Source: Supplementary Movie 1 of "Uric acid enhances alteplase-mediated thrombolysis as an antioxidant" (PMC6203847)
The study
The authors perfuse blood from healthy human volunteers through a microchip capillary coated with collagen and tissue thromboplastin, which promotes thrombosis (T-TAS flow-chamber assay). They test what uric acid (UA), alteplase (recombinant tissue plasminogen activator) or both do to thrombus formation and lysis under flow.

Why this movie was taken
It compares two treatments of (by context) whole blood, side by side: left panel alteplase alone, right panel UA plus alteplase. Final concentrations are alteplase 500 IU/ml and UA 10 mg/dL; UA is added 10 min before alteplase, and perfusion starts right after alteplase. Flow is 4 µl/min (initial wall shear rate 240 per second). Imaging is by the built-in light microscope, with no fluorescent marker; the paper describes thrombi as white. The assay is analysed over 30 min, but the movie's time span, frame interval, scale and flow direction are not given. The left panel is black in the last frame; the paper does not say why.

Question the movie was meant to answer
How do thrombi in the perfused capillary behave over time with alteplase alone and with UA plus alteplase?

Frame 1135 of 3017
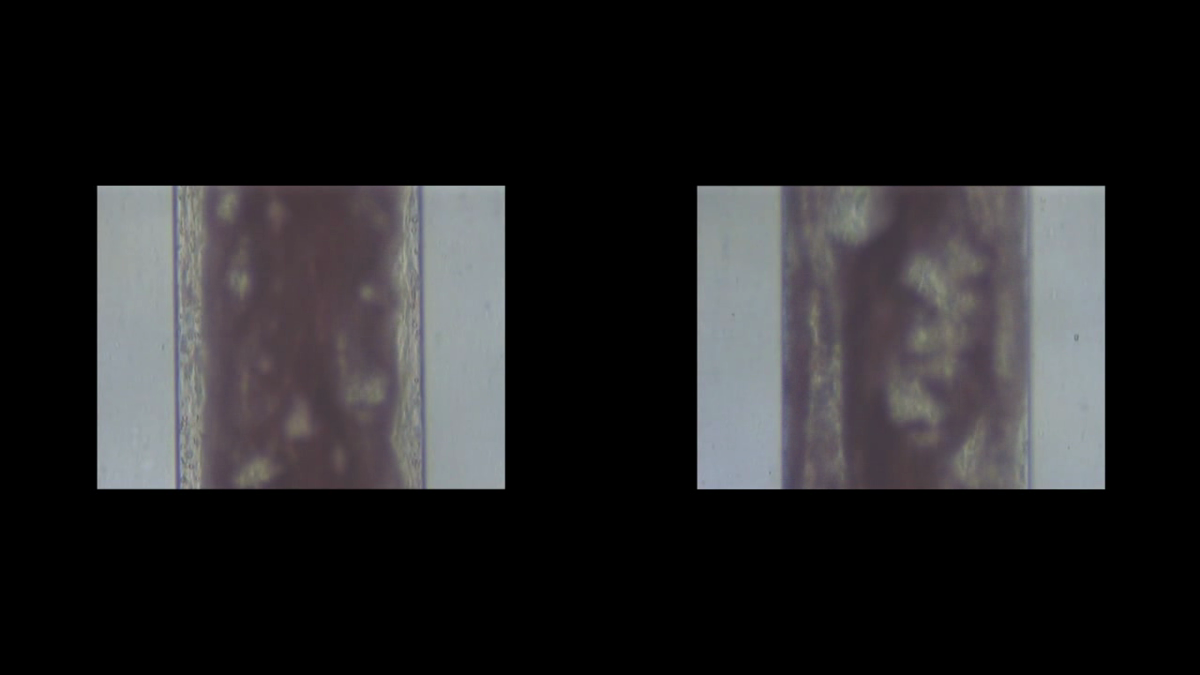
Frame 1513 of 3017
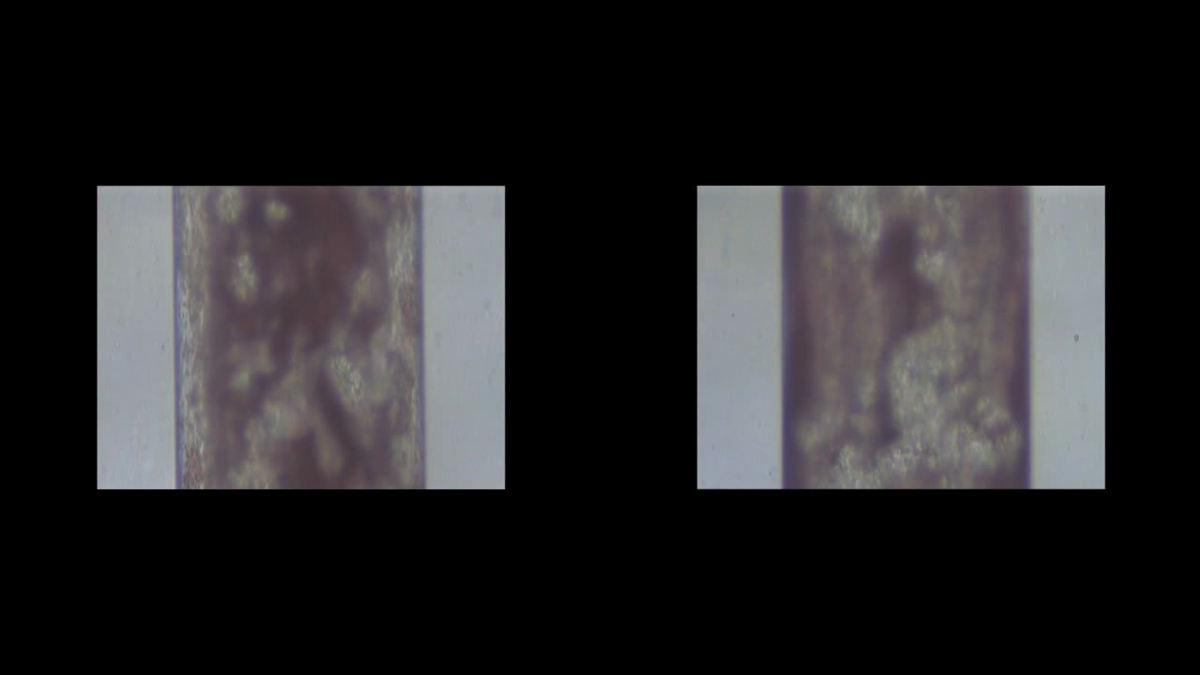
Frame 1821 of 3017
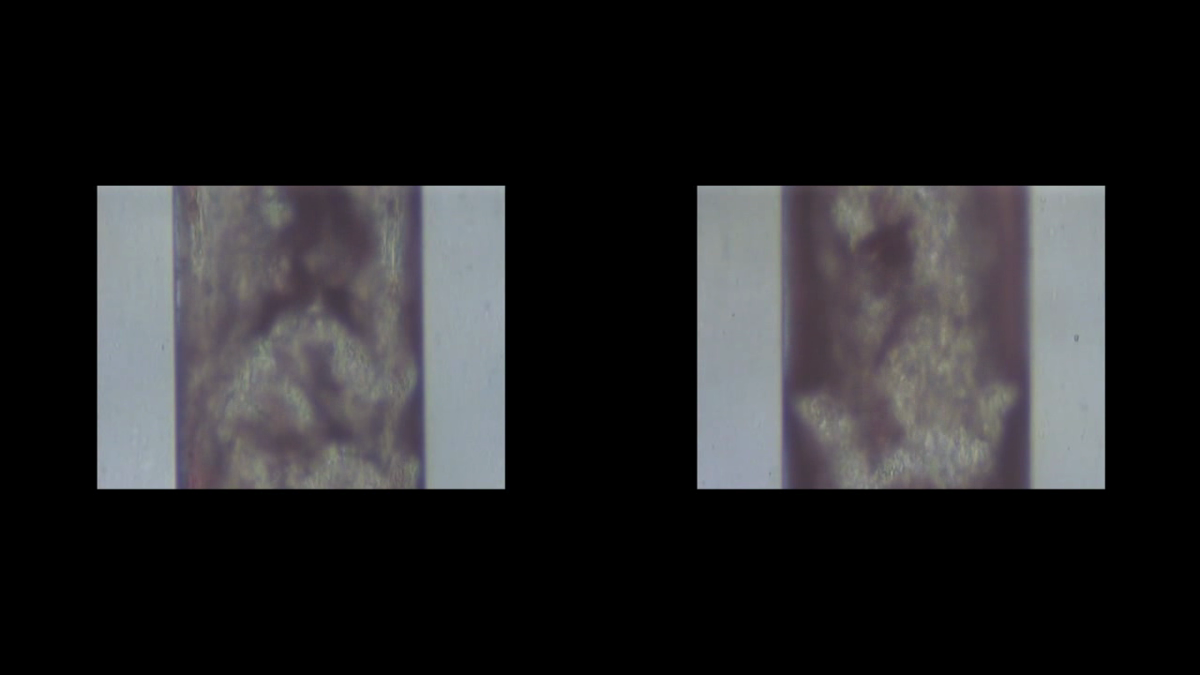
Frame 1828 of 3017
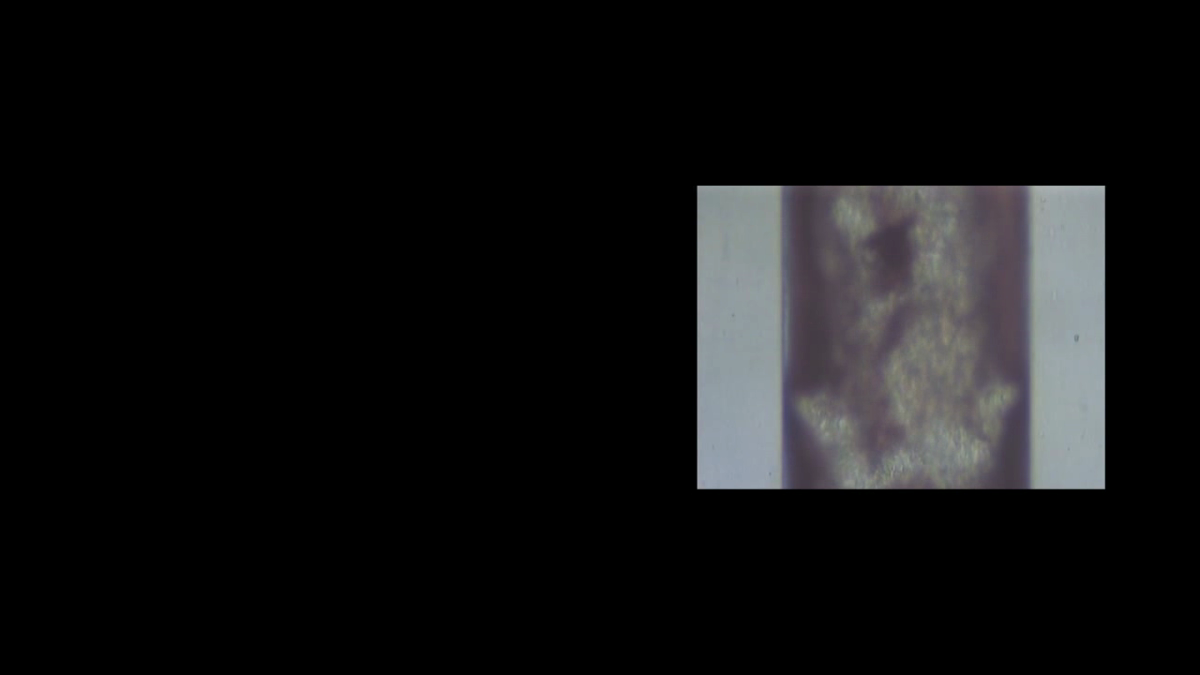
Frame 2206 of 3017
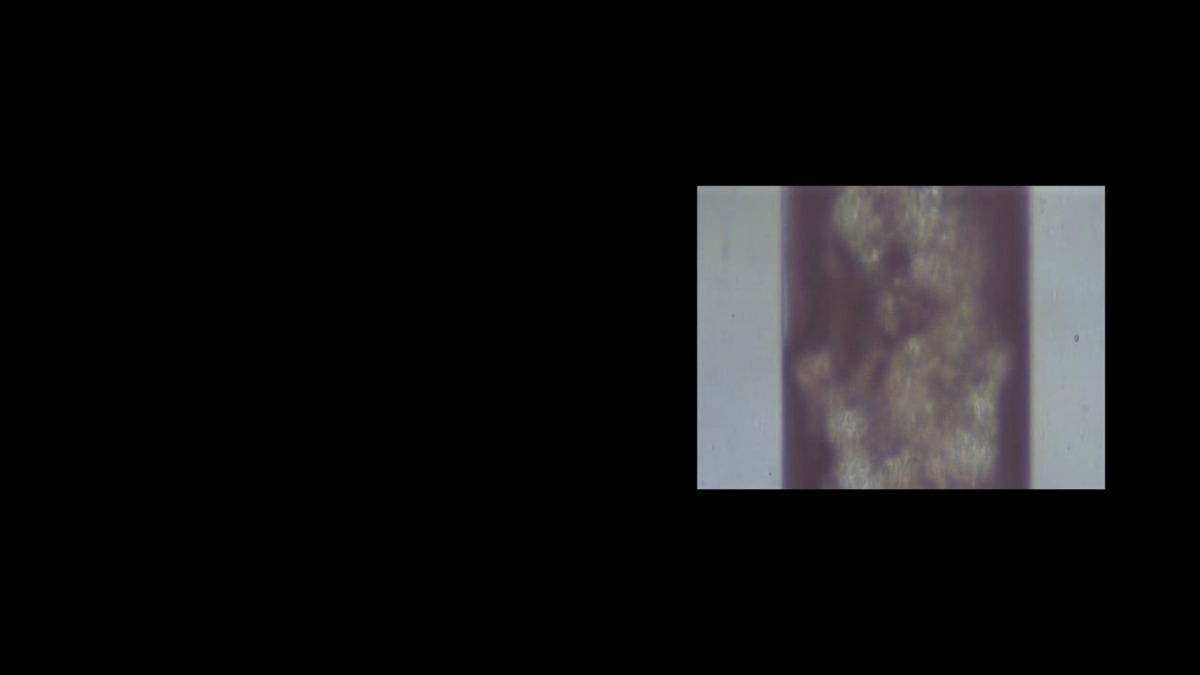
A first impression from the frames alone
The alteplase-alone wall layer may also come loose from its wall fairly quickly, before it fades. Small inclusions in this layer keep their places from about 431 to 1463, then the pattern is lost by 1513. By 1549 the dark blood-like rim against the wall is broader and the layer's inner edge lies slightly further into the lumen. Only then does the layer blur. The notes call this loss gradual, over some 300 frames, in contrast to the sheet peeling with UA. If loosening takes about 50 to 90 frames and fading follows, both capillaries may share adhesion failure and differ in how far the sheet is pushed. That would weaken the main treatment contrast. Focus change or clot overlying the layer could also blur it.

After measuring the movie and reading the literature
Clot layer shifts off wall before capillary fills
In the one capillary given alteplase alone, most of the left wall's clot layer shifted inward by about two pixels while still in sharp focus, and only later blurred and showed darker margins, so partial loosening from the wall is not special to the uric acid capillary.

Not testable here: whether alteplase causes the event. There is no movie without alteplase, one capillary per treatment, and no pressure trace tied to frames.

What is seen is that most of the left wall clot layer in the alteplase-alone capillary shifts inward before it blurs. Over frames 901-1303 six of six windows show no sideways movement. At 1477 one of 14 near-wall rows has moved; by 1501, 11 of 14 have, with a median of 2.2 px, similar to the middle of the layer. The three lowest rows stay put, so the loosening is patchy. The wall edge is fixed, and fine detail is as sharp at 1501 as at 1477, collapsing only from 1513. Refocusing therefore does not explain the first step. Five wider windows reach 5-8 px by 1549.

Several measurements limit the claim. No dark gap opens at the moment of the shift; the upper rim darkens only by about 1525, then partly brightens again. Redness of the upper layer rises after the shift, not with it. The layer deforms rather than moving rigidly, and the last 5 px at the wall cannot be tracked. All three lumen aggregates followed also drift inward, one of them earlier. On the right wall three of four usable windows move 1-2 px, and the early pattern loss there coincides with an overlying tract. A widening red streak and later dark rim make separation there probable, not certain.

The UA panel shows larger, abrupt lifting around 967-985. Some loss of wall hold thus occurs in both panels; with UA the clot is gone by 2905, while without UA the lumen clot fraction rises from 0.36 to 0.56.

As to cause, lysis at the wall is plausible: TPA detaches plasma clot from a tissue factor surface (PMC5501595), and in this paper alteplase alone released D-dimer in PRP although all six PRP runs occluded. Clot retraction, pulling by aggregates and pressure remain open.

The paper calls this run a non-responder and does not mention detachment in the passages read, yet its Fig. 1a still shows dark margins between clot and wall. Its contrast is incomplete rather than wrong. The phenomenon is known; only the setting is new. The deciding test is this tracking in control, UA-only and antifibrinolytic chips with synchronised pressure.

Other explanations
1. Focus change or overlying clot only: tested; came out against for 1477-1501 on the left (constant sharpness; blur controls give no inward shift). Probably explains much of the fading after 1513 and part of the early right-wall pattern loss. About 7% as full explanation.
2. Camera drift or channel widening: tested and rejected, wall edges and debris fixed. Under 2%.
3. Clot retraction or aggregates pulling the layer inward, without lysis: open. For: 3 of 3 left-half aggregates move inward, one before the layer does; a tract bridges the right layer at 1441-1501. About 30% as main cause.
4. Rerouted flow or rising pressure prising the layer off regardless of drug: open, compatible with 3 and with lysis. About 25% as main cause.
5. Internal stretching of the layer while its base stays stuck: near-wall strip moves as much as the middle, which counts against it, but the last 5 px are untested. About 13%.
6. Dissolving in place as the first step: counted against by features that survive and move. It may follow.
(Causes 3 and 4 overlap with the loosening itself; the figures are not additive.)

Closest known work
Nearest: PMC5501595 (opened, passages). Same: with TPA present during tissue-factor-triggered clotting, lysis starts at the activating surface and detaches the clot from it; at high TPA it then stops. Differs: plasma in a thin layer without flow; no capillary, whole blood or UA. What is left as new is only the setting: a layer shifting off the wall under flow, in one whole-blood run that the authors call unresponsive.
PMC5702421 (opened, passages): same group, chip and flow rate, edaravone; same wording on collapse, no wall detachment in the passages read.
PMC10150236 (opened, passages): one patient, thrombi detach from pulmonary artery wall two minutes after a plasminogen activator, then dissolve.
PMC3880267 (opened, passages): detachment in stenosed channels without TPA, at higher shear; detachment does not need lysis.
PMC5547037 (opened, passages): chip of the same type with anticoagulants; wall-side thickness only.
PMC7924342 (opened, passages): tPA and shear; no detachment in passages read.

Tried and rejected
Fixed-template search gave poor maxima after 1489, hence stepwise tracking. Unchained matching from 1471 to 1501 is noisy (32 inward, 6 outward, 4 zero of 42). Left row 70 and right row 60 were not used for distances. Redness is a weak measure: it varies by about 2 units between quiet frames. On the UA right wall the tracker lost its match at 979 in 3 of 4 windows (correlation below 0), so it does not follow that abrupt jump; only one of four windows shows a large net shift (21 px by 1075). The lifting there rests on the images. The lumen clot fraction is a simple threshold. The earlier wording 'rigid motion' and 'both walls' was withdrawn.

